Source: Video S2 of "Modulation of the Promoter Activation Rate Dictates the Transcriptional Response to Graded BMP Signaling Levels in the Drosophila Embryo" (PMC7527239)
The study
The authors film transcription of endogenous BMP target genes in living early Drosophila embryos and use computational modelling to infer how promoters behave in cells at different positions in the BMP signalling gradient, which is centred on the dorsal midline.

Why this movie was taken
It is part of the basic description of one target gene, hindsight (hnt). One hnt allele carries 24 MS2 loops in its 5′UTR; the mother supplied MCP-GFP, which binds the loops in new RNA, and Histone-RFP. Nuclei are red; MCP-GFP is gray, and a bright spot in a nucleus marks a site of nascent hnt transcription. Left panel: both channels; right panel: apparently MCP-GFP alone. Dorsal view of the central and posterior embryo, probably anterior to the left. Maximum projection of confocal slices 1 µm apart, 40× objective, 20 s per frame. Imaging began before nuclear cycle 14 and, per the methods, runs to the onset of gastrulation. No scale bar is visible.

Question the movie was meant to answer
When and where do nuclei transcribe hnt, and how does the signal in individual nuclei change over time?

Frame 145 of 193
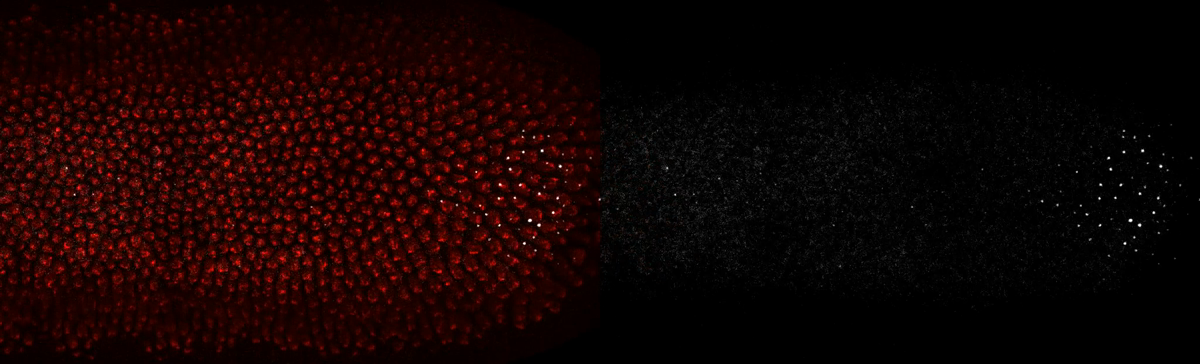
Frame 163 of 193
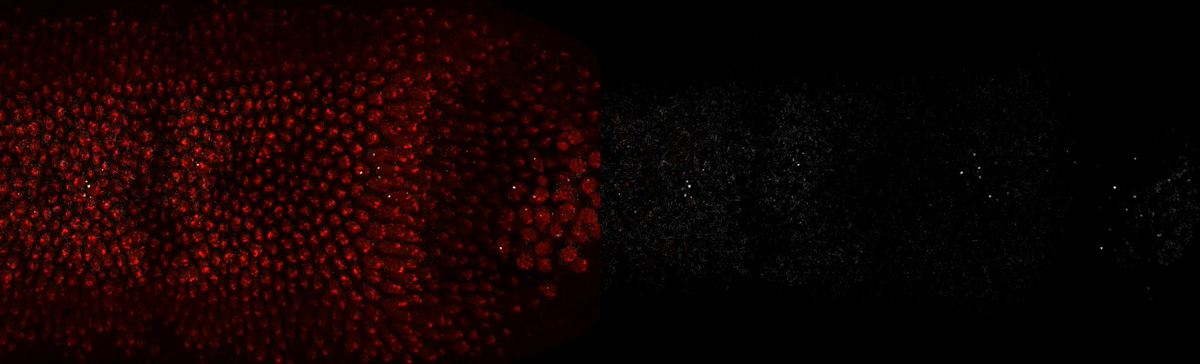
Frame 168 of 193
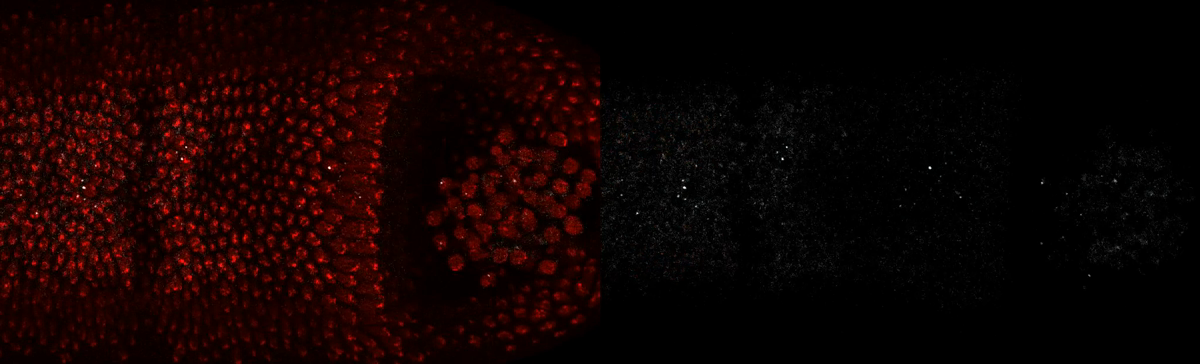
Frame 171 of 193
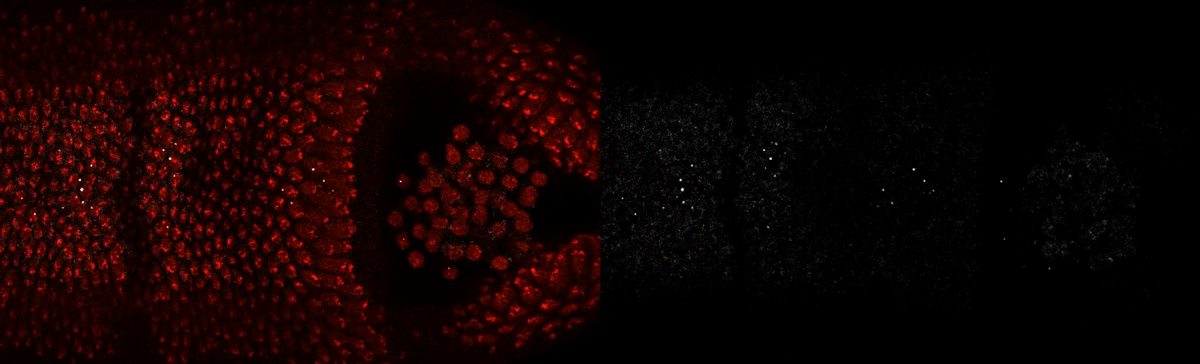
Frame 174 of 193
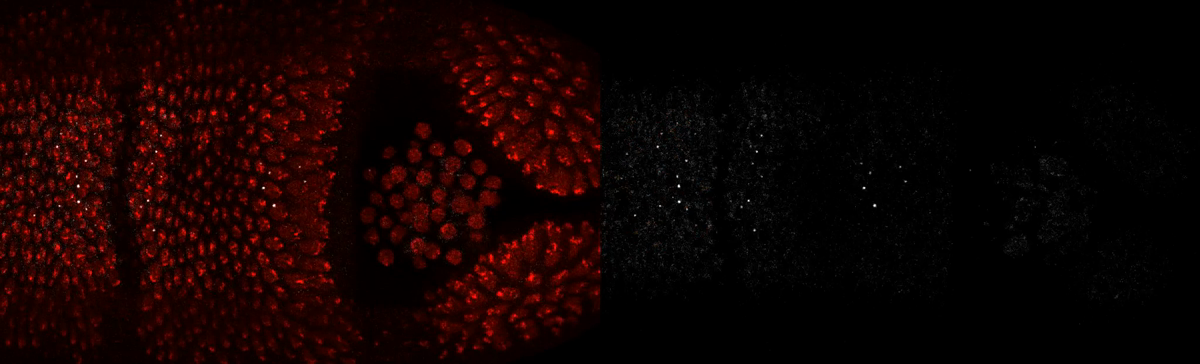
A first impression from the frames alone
Midline hnt firing lulls before gastrulation and then recovers. Seen: MCP-GFP spots peak at about 35 near frame 125, fall below ten around frames 141-157, and recover to about 32 dorsal loci by frame 193, while nuclei stay undivided. From established knowledge, BMP signal refines to a narrow, intense midline peak before gastrulation, so a simple rising input predicts a sustained response. Inference: BMP input, an activator or promoter competence may dip, giving two waves. The lull overlaps the first faint appearance of the transverse groove (frames 145-154), when nuclei also look rounder and fainter, so a brief loss of depth is a real alternative.

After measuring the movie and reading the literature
Hnt transcription dips at gastrulation, then partly returns
In one fly embryo, visible transcription of the gene hnt along the back nearly disappears as gastrulation movements begin and later partly returns, and too few nuclei could be followed to tell whether the same nuclei restart or new ones take over.

What cannot be tested here comes first: there are no z-stacks, no BMP or promoter reading, and no second usable hnt movie past the cephalic furrow.

The fall is real in the pixels. Among 66 midline nuclei with validated tracks, 20 carry an hnt site at the peak and 5 in the trough; 17 lose one and 2 gain one. Optical loss contributes, since nuclear histone signal drops 29%, and at a low threshold more dim sites persist than the first reader counted. But scaling the peak sites by the same loss predicts 14.6% of nuclei on, and 3.4% are seen. That test assumes both colours fade equally. Posterior sites in the same frames remain bright, although some are saturated.

The fall is neither hidden nor unique to this embryo. The source paper plots its onset: mean hnt turns down after about 47 minutes in all three embryos, and an example nucleus is inferred off by then. ush-locus movies S1, S4 and S5 fall strongly, S3 only slightly. The paper's curves stop at the cephalic furrow by definition, so the trough itself lies outside them. It coincides with the first dorsal folding rather than preceding gastrulation.

The return is weaker. In tracked tissue it is not significant by frame 176 (8 of 66 against 5) and appears by frame 184 (10 of 51 against 2, p=0.02). The impressive final count of about 30 mixes tissues: 18 of 31 sites trace back to outside the main first-wave band, though a second tracking method disagrees about those cells. Clear recovery occurs in none of the five other movies. MCP-GFP aggregates, reported at gastrulation in another line, remain a minor rival.

Do the same nuclei restart? Unresolved. By frame 184, 2 of 11 first-wave nuclei and 8 of 40 others are on; by frame 176, 4 of 20 and 4 of 46, leaning the other way.

I conclude that the blastoderm phase of hnt transcription ends at the onset of gastrulation (about 85%), and that new dorsal transcription follows (about 60%). A dip in BMP signal, a change of activator, or a change in the promoter could each produce this; nothing here separates them. After the paper's own curves, only the trough and a modest return in one embryo are new. Nucleus-tracked 3D stacks of several hnt embryos, filmed past the furrow with an MCP-only control, would decide.

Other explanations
1. Optical loss (depth, scattering, bleaching) makes the whole lull: about 10%. For: red -29%, background -17%, and the lull is shallower at low threshold. Against: the 0.71 simulation (14.6% predicted, 3.4% seen) and bright posterior sites.
2. The final recovery is mainly cells carried into the box: about 45% as a major part, about 15% as all of it. For: 18 of 31 final sites trace outside the first-wave band; a spot cluster visibly moves left in frames 154-178; the rise in tracked tissue is not significant by 176. Against: 10 of 51 versus 2 of 51 tracked nuclei by 184; flow and nucleus tracking disagree about the gap cells.
3. Late dots are MCP-GFP aggregates: about 8%. For: larger aggregates during gastrulation in control embryos of another, homozygous MCP line. Against: 0 dots above threshold in the posterior tissue at frames 176-193. No MCP-only control for this line was available.
4. A transient BMP dip with the same nuclei resuming: about 15%. For: ush falls too; refiring leans to first-wave nuclei by 176 (4/20 against 4/46). Against: no enrichment by 184; Medea-GFP is reported narrow and intense up to gastrulation. BMP was not measured here.
5. Mitosis: <3%; dorsal nuclei stay undivided.

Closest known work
PMC7527239 (opened, source) is nearest: it plots the start of the fall in three hnt embryos. Left over: the trough after 50 min and the partial return, in one embryo.
PMC9183233 (passages opened): live MS2 at gastrulation; Notch-responsive reporters rise while overall mean vnd transcription falls. Same: a change at gastrulation. Differs: different tissues and genes, no fall-and-return of hnt.
PMC10283159 (passages opened): same hnt-MS2 line, posterior domain, nc14; reports two peaks for mew, not hnt.
PMC11381920 (passages opened): Medea-GFP intense before gastrulation, pnr reporter sustained until gastrulation; not followed afterwards.
PMC12204166 (passages opened): Dpp phases at stage 5 and stage 9, the later one beyond this film.
PMC11701513 (passages opened): MCP-GFP aggregates at gastrulation.
PMC7982776 (passages opened): imaging protocol. Later hnt expression in amnioserosa is established knowledge, not tested here.

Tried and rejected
Fixed-box counts as sufficient evidence (tissue moves up to about 12 px per frame late). 'Return mostly in other nuclei': tested again with validated tracks and not resolved. Earlier refiring windows gave 4/27, 6/18, 2/12 for early-active and 6/46, 9/39, 8/33 for others, no consistent direction. Spliced frames: no jump in frame differences. S6 as an hnt-locus replicate: too dim and short. Searches found no published hnt lull or return.

